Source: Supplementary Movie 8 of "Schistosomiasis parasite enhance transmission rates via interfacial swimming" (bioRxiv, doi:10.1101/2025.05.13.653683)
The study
The authors film cercariae, the short-lived larvae that leave infected snails and penetrate human skin, in the laboratory and in water from a field site in Senegal. They compare the swimming with physical models of a body that has a head and a tail of different weight.

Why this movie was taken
It is a close-up of one cercaria swimming at the air-water interface, most probably seen from above. The supplement's movie numbers do not match its captions, so a view from the side is possible. The larvae are Schistosoma mansoni, shed from laboratory Biomphalaria glabrata snails into artificial pond water. No stain or fluorescent marker is described; the animal appears bright on a dark grey background. There is a single panel, opening with a title card. The label reads speed 0.1x, i.e. slowed tenfold; no clock is printed. The methods give up to 300 frames per second, but not the rate for this movie. Scale bar 0.5 mm.

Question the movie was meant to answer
How does a cercaria at the water surface move its body, how is it oriented, and how does it travel?

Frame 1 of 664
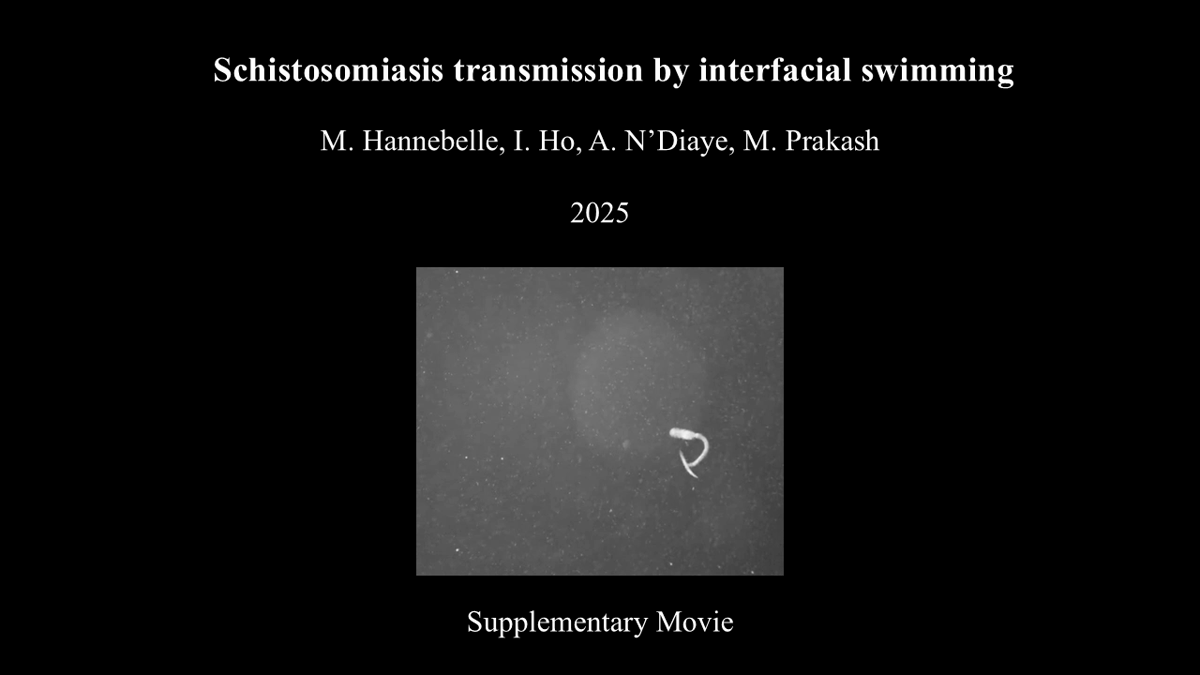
The animal is a single Schistosoma mansoni cercaria, a non-feeding larva that has left its snail and must reach human skin before its stored glycogen runs out, usually within a day or so. Its compact head carries the suckers and the gland cells whose secreted proteases help it through skin. The slender tail is a disposable motor that ends in two furcae and is shed at penetration. In other work, longitudinal muscles on opposite sides of the tail contract alternately and bend it from side to side; cercariae in open water often swim tail-first upward, then pause and sink. At this scale viscous drag largely governs the motion, so the furcae and the unequal head and tail matter for how each bend becomes travel. The movie asks what the larva does at the air-water surface, where skin may first meet the water.

Here the larva is intact and strongly flexed: the thick head leads into a tail curled round in a deep hook, with the furcae splayed almost crosswise at its tip. So deep a curve suggests that muscle on the inner side is contracted, probably mid-stroke, but this one title-card image cannot separate beating from a held posture, or show the direction of travel.

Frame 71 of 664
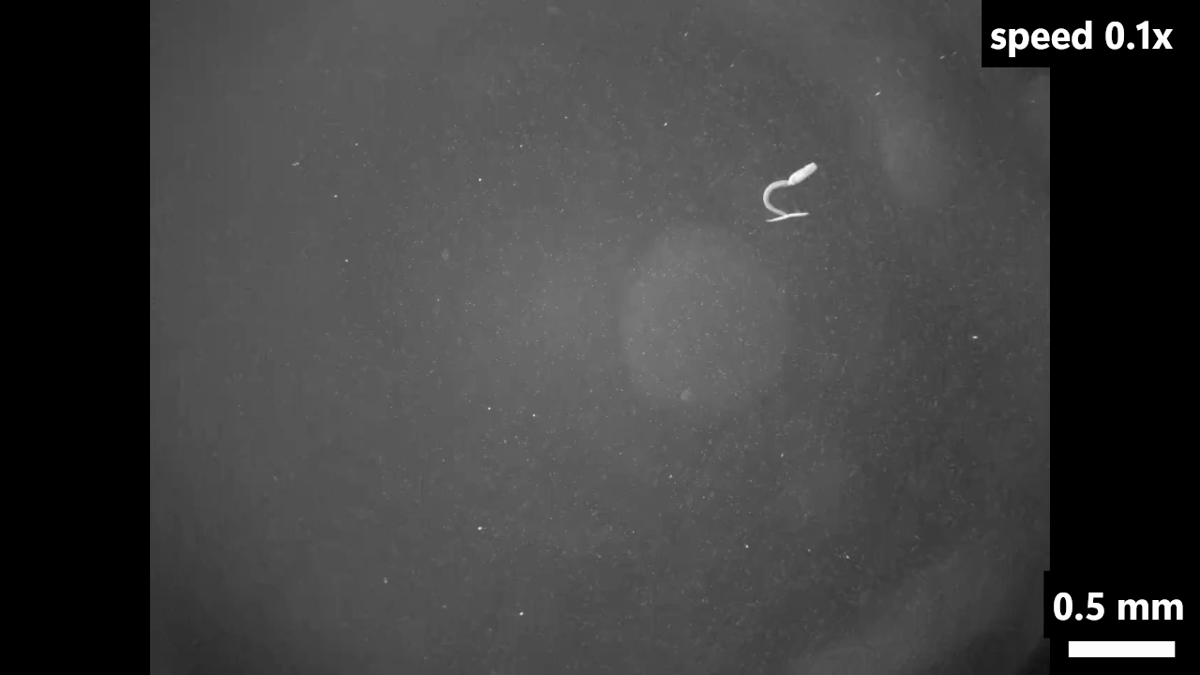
The larva's tail can flex to either side, which fits antagonistic longitudinal muscles contracting in alternation. Measured from the head, the tail now hooks the opposite way from the title image, and this makes one fixed, held curl less likely. A half-roll of the body could also mirror the shape, and no intermediate stroke is shown here, so beating is supported but not yet proven.

The compact head stays nearly straight while the slender tail takes almost all the curvature, so the tail is probably the motor and the head a passive counterweight. The furcae are spread into a crossbar at the tip, which would make them a high-drag paddle. Head, tail and furcae are all sharply focused, consistent with the animal lying along the surface.

Against fixed background marks, the two positions are roughly a millimetre apart, about two body lengths. Because the title image has no known time, neither speed nor leading end can be inferred.

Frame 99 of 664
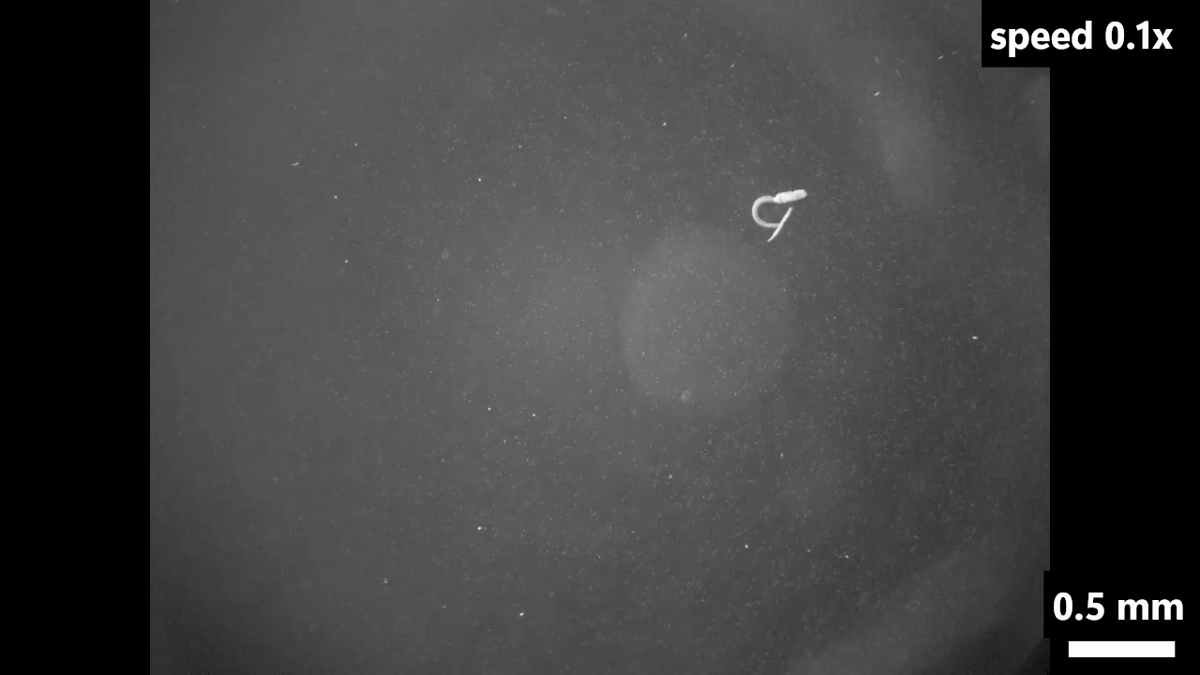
The cercaria is beating: its tail goes from a hook on one side to a hook on the other and back, slightly more than one full stroke. The intermediate shapes show the bend reversing along the tail, so the half-roll I left open is not needed, and alternating contraction of opposed longitudinal muscles is the likely drive.

Each old bend ends up beside the head as the outer tail straightens, and the opposite bend then appears nearer the furcae and deepens. Bends therefore run from tail tip toward head. That order is not time-reversible, which is what a swimmer needs when viscous drag dominates, and a headward wave should push the body tail-first. The larva indeed shifts about 0.1 mm furcae-first, although the start and end phases do not match exactly.

The head swings through more than a right angle, probably counter-rotating against the tail's torque, while the furcae stay spread. The first hook returns after about 24 to 26 frames, so if every frame was kept at 300 per second, the beat is near 12 Hz.

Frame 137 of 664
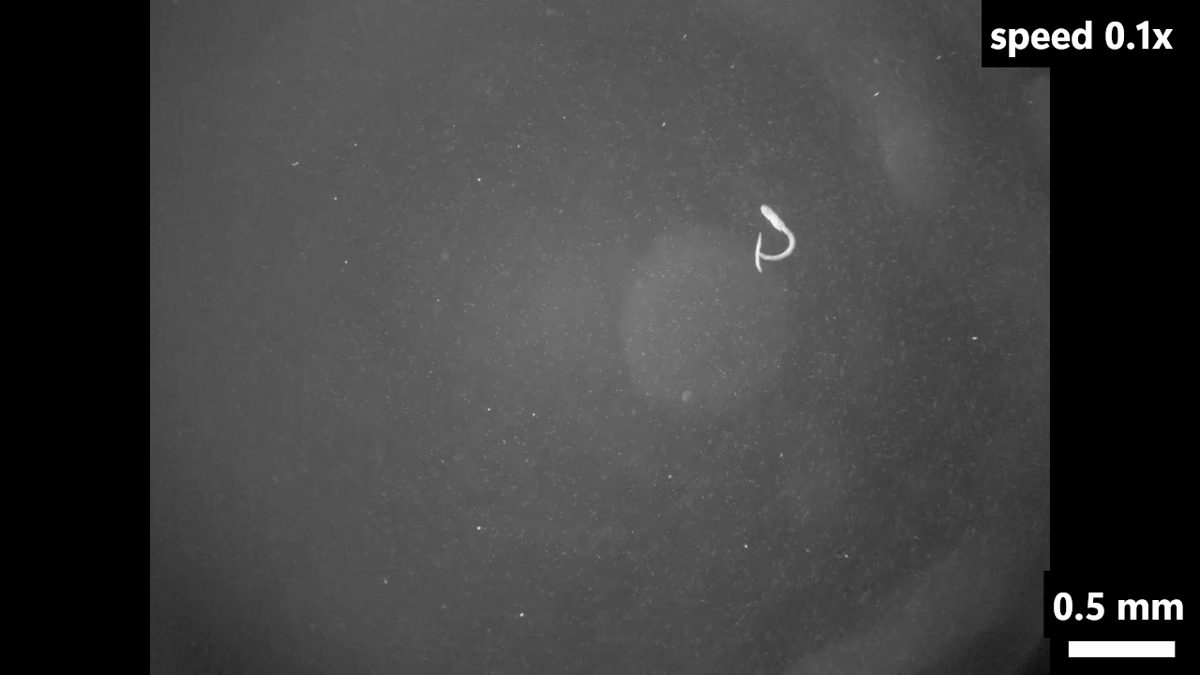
The cercaria keeps beating at a steady rhythm and travels tail-first. It completes about one and a half strokes without a visible pause, and both hooked postures recur after about 25 frames (near 12 Hz if all 300 frames per second were kept). Comparing matched phases removes my earlier caveat: each beat carries the body about 0.08–0.09 mm furcae-first, around a sixth of its length, or roughly 1 mm/s at that rate.

Each new bend again arises near the furcae while the old one persists beside the head, strengthening the case for a headward wave. As the tail uncurls, the furcae advance and the head recoils; as it hooks, the head is drawn after them and the furcae slip back less far. The spread furcae are therefore probably acting as a partial drag anchor. The head's swings to either side nearly cancel, suggesting balanced contractions of opposed muscles that keep the path almost straight.

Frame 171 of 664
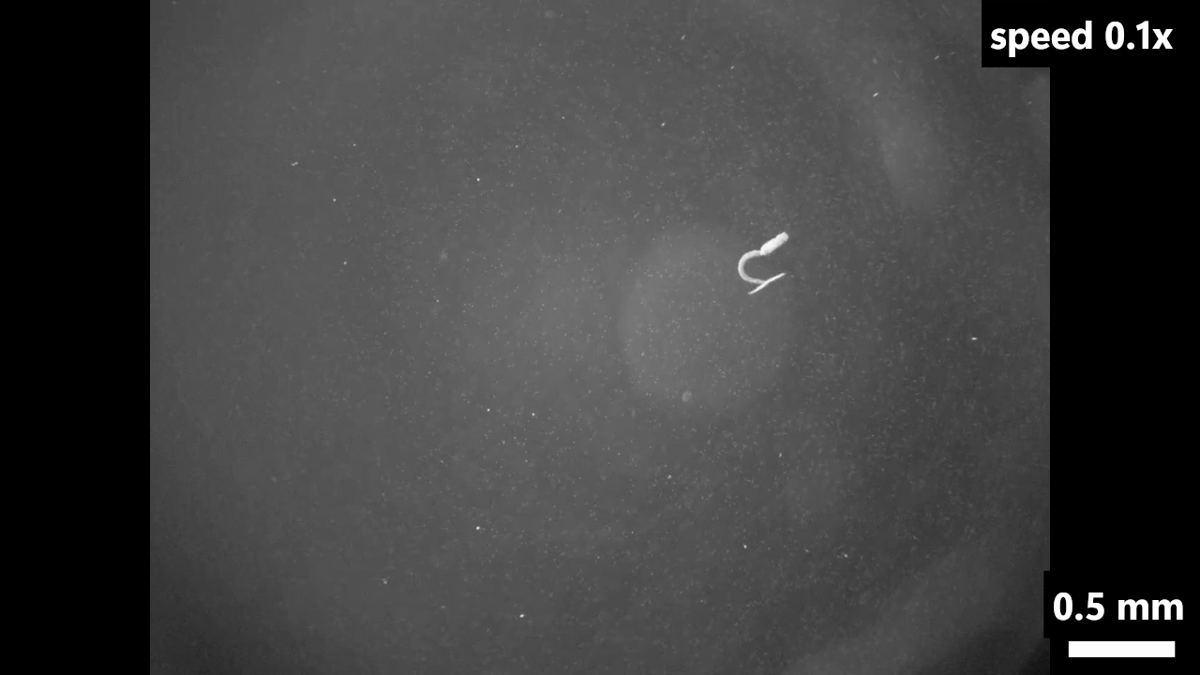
The cercaria holds a regular gait, swimming furcae-first for nearly another one and a half strokes with no visible pause. The deep hook to one side returns almost exactly after 24 frames (12.5 Hz if all 300 frames per second were kept), with the body about 0.08 mm further along. The earlier per-beat advance is therefore repeatable. So regular a rhythm would fit a neural or muscular pacemaker in the tail, but nothing here records one; in other cercariae, electrodes in the tail pick up spontaneous activity that differs with the type of swimming (PMC4890892).

The furcae add something new: they stay spread, but their crossbar swings from roughly square to the tail in the deep hooks to clearly oblique as the tail straightens. During extension they move forward mostly along their own length, probably cutting drag. As the head is drawn in by about 0.08 mm, the tail end slips back about 0.05 mm, so any anchor is partial and orientation as well as spread may matter. Other work proposes a flexible tail–furca joint; passive swivelling would fit, but active furcal muscle is not excluded.

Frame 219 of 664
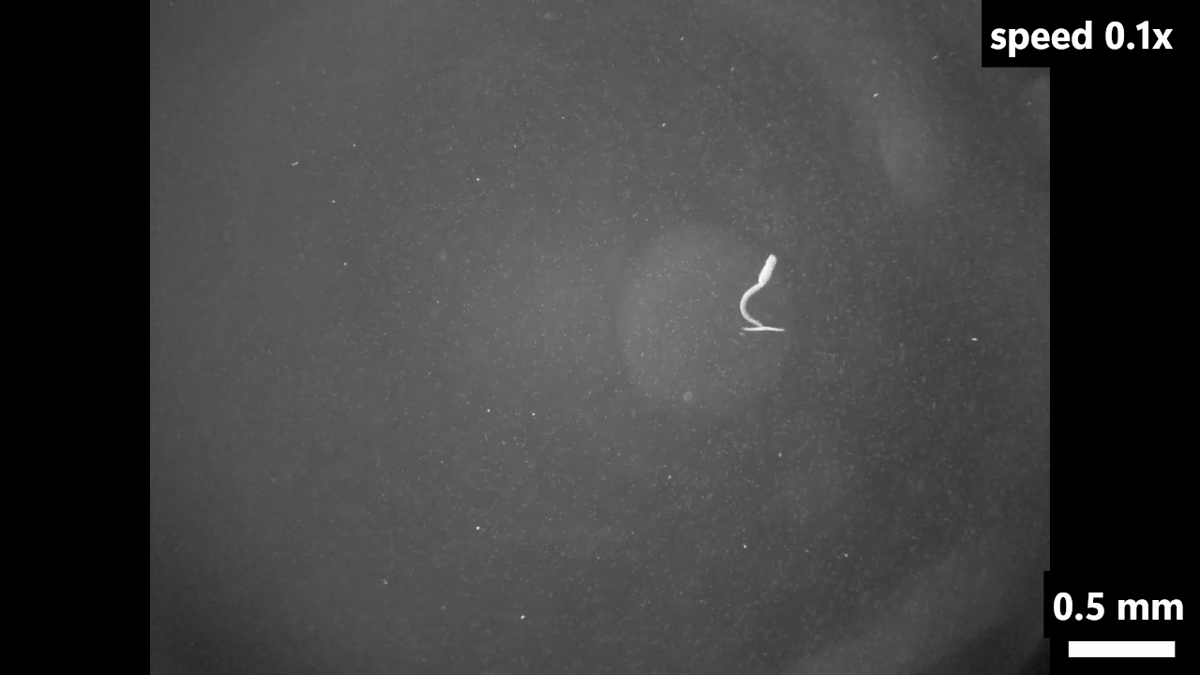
The cercaria keeps swimming furcae-first through almost two more strokes without a visible pause, so its tail motor still runs as a sustained drive. The hook to one side, sampled every 24 frames, is caught at a slightly earlier, more open stage each time. The beat has therefore lengthened slightly to 25–26 frames, near 12 Hz if all 300 per second were kept, so the pacing probably varies a little between beats.

The opposite hook recurs in nearly the same form about 0.08 mm farther along, matching the earlier advance per beat. The head still swings to both sides, and within this short stretch the path stays nearly straight.

During one extension the furcal crossbar turns to within roughly 30–40° of the tail, then stands nearly square to it in the next hook. This fits a low-drag advance, but the hold that follows is weak: each closure lets the tail end slip back about 0.05–0.07 mm while the head gains 0.08–0.09 mm. Passive and muscular turning remain indistinguishable. Body and furcae stay sharp throughout, consistent with planar beating along the surface if the view is from above.

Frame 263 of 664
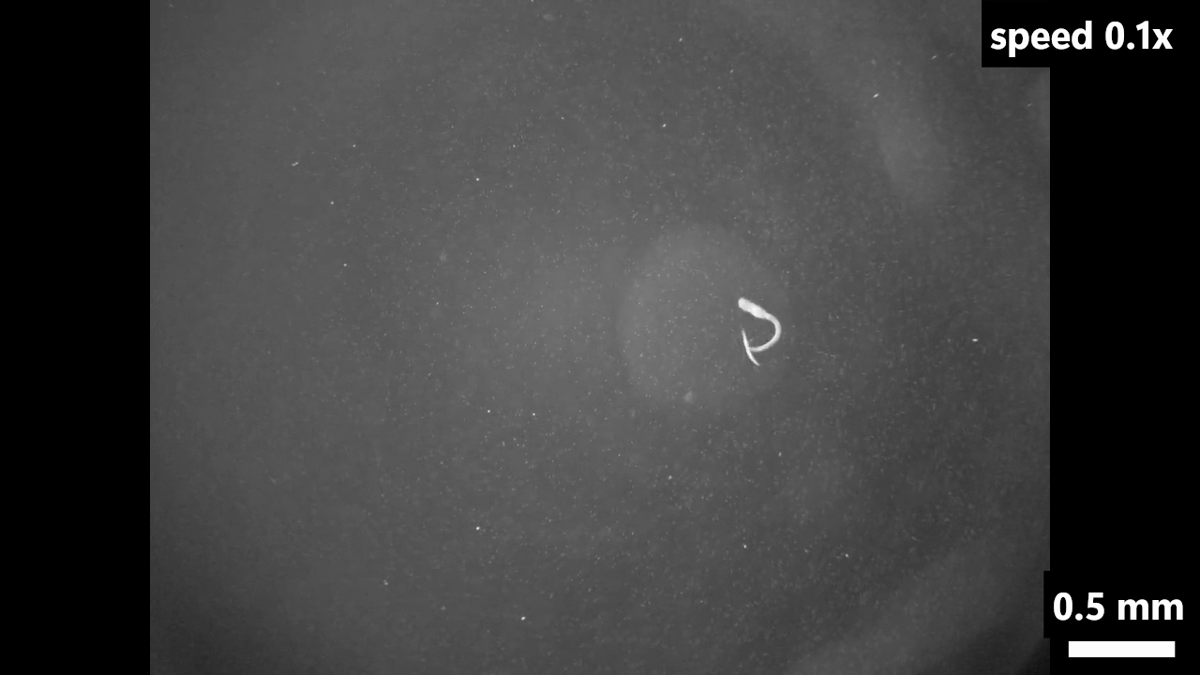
The cercaria keeps swimming furcae-first through almost two more strokes, and hooks to both sides carry it about equally far, but they are not equally long. One hook occupies 13–14 frames of the beat and the other about 12, and the longer one also bends somewhat deeper. One muscle set probably contracts longer or is opposed later.

As the tail closes from straight into a deep hook, the head is drawn forward about 0.07–0.09 mm while the tail end slips back about 0.05–0.07 mm, whichever way the hook faces. This leaves room for only a weak anchor at the furcae.

The furcae start each closure spread almost broadside to the path, then swing toward the line of travel as the tail curls. I earlier linked high drag to the deep hook, where the furcae stand square to the tail; relative to the path, they are most broadside earlier. Yet much of the slip happens while they pass through broadside, so that orientation does not visibly improve their hold.

Hooks sampled 22 frames apart look slightly less advanced the second time, so the beat is about 25 frames, with 0.08–0.09 mm gained per beat. No pause is visible.

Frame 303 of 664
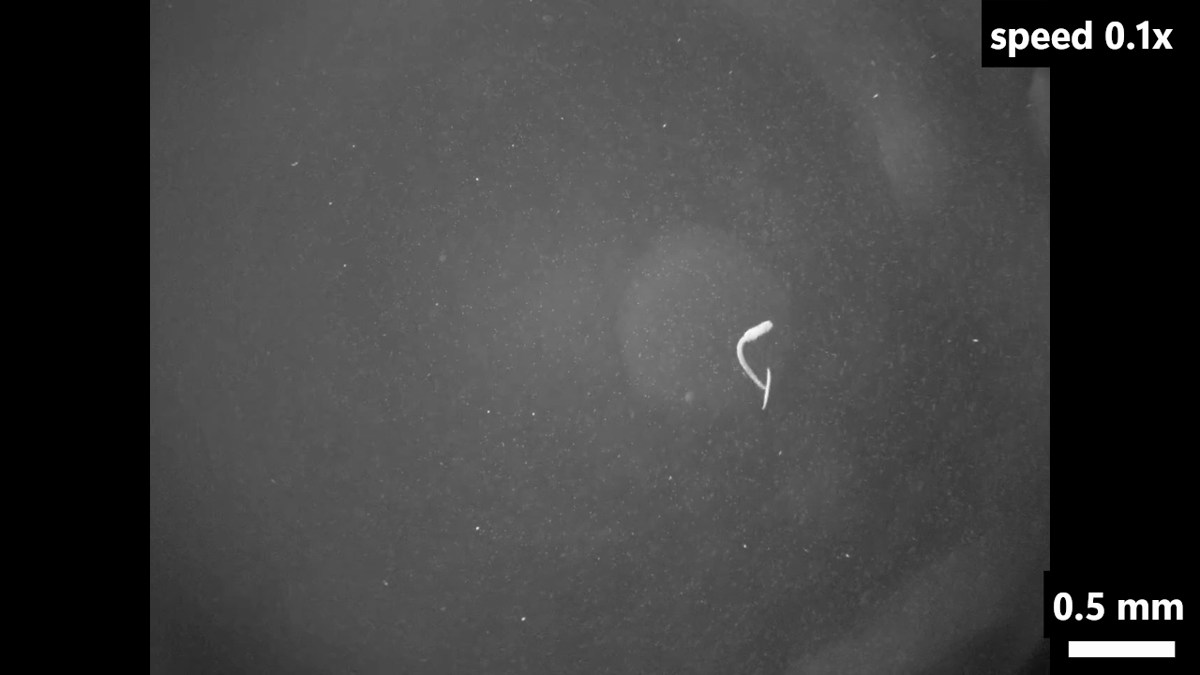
The cercaria is still swimming furcae-first, and the turning of its head fits a drag anchor better than the turning of its furcae. When the tail begins to close, the furcae lie broadside to the path and the head points along it, yet the head's advance of about 0.07–0.1 mm is largely matched by 0.05–0.07 mm of slip at the tail end. When the tail reopens, as in the current frame, these orientations are reversed: the furcae are nearly end-on and slide forward about 0.1 mm or more, while the head, lying largely crosswise, recoils only 0.04–0.05 mm. The head is therefore probably more than a passive counterweight, although its turning may still be passive.

Near-mirror postures 13 frames apart are separated by about 0.04–0.06 mm, so each half-stroke contributes roughly half the beat's advance. The present hook also keeps its bend near the head while the outer tail has straightened, again fitting a headward wave. Hooks sampled 27 frames apart are more open the second time, consistent with a beat of roughly 25 frames, and no pause is visible.

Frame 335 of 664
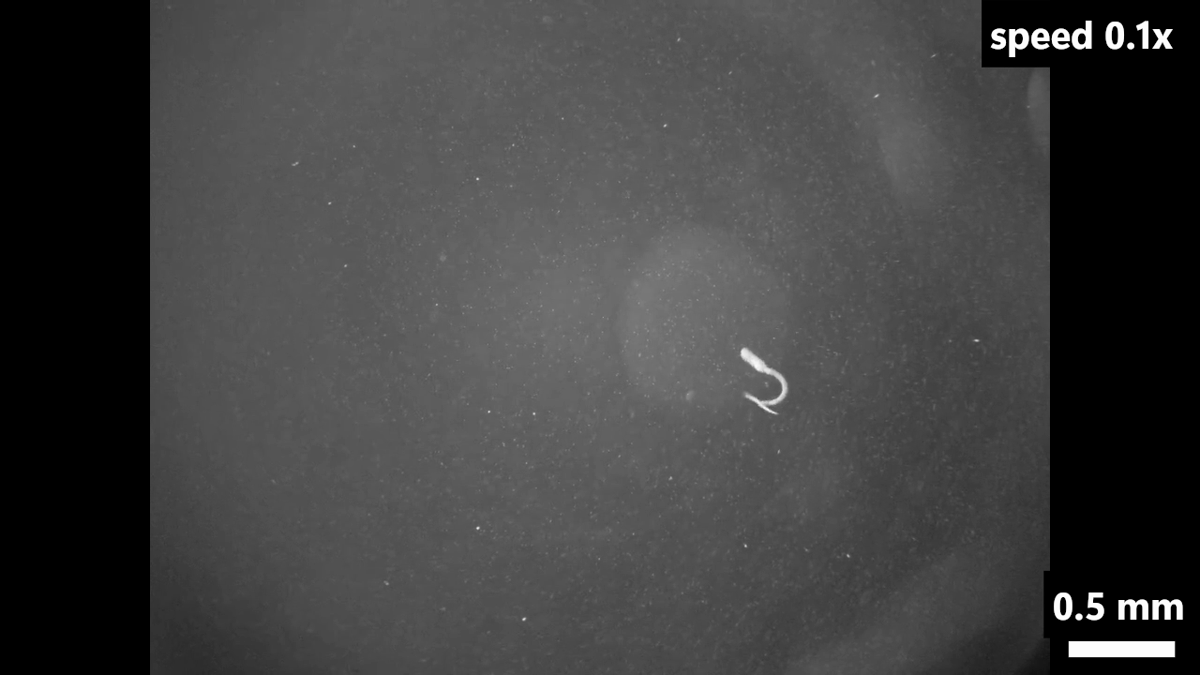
The cercaria keeps swimming furcae-first, and its tail now shows most clearly how one bend succeeds the next. As each hook opens, the tail briefly takes an S-shape: the old bend lingers beside the head while the opposite one forms toward the furcae, then deepens into the next hook. Two opposite bends at once suggest that opposed longitudinal muscles are active at different levels of the tail, with contraction or relaxation staggered headward. Passive bending by drag may contribute, and muscle activity itself is not visible.

Both ends of the body leak. During closing the head gains about 0.08–0.09 mm while the tail end slips back about 0.06 mm; during reopening the tail end gains about 0.1 mm while the head recoils about 0.04–0.05 mm. The ends thus move back and forth, but the body as a whole keeps creeping forward through the stroke.

Hooks 27 frames apart lie about 0.09 mm apart, the second at a slightly later stage, so the beat is near 25 frames. The course is no longer straight: it has by now bent gently to one side, toward the hollow of the hook that lasts longer.

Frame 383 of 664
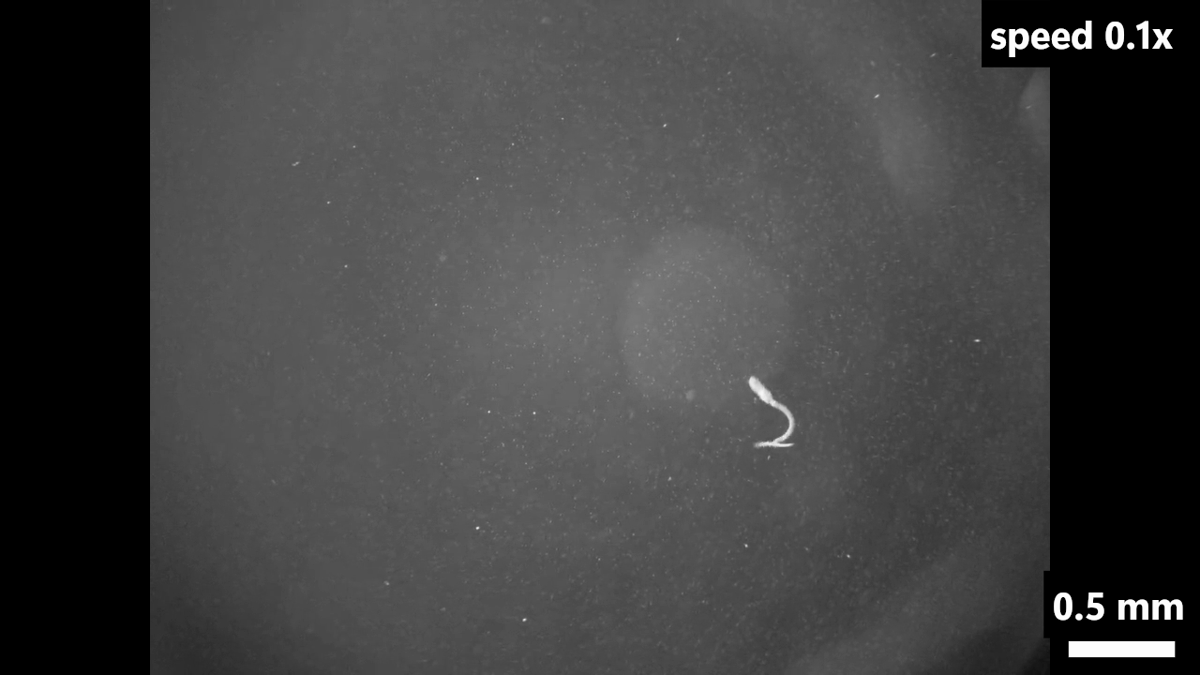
The cercaria's tail beats at a near-constant rhythm, driving two more strokes furcae-first without a visible pause. The same hook, sampled at 24-frame steps, is more open each time, and the S-shapes and opposite hooks between them also come slightly earlier in the stroke. The beat therefore lasts a little over 24 frames, about 25, or 12 Hz if all 300 frames per second were kept. So steady a rhythm would suit a pacemaker in the tail, which the movie cannot show.

The furcae lie almost broadside to the path as closure begins and clearly oblique in the deepest hook, but their backward slip is fastest in the early, broadside part. They are therefore not a firm anchor there. The head meanwhile turns more crosswise as the hook closes, which probably helps it resist recoil when the tail reopens. In the latest S-shape it remains tilted while the furcae have already pushed forward, so tail extension begins before the head swings back into line.

The body gains about 0.17 mm over roughly two beats, matching the earlier 0.08–0.09 mm per beat, with no sign of tiring. Its course continues to bend slowly toward the same side.

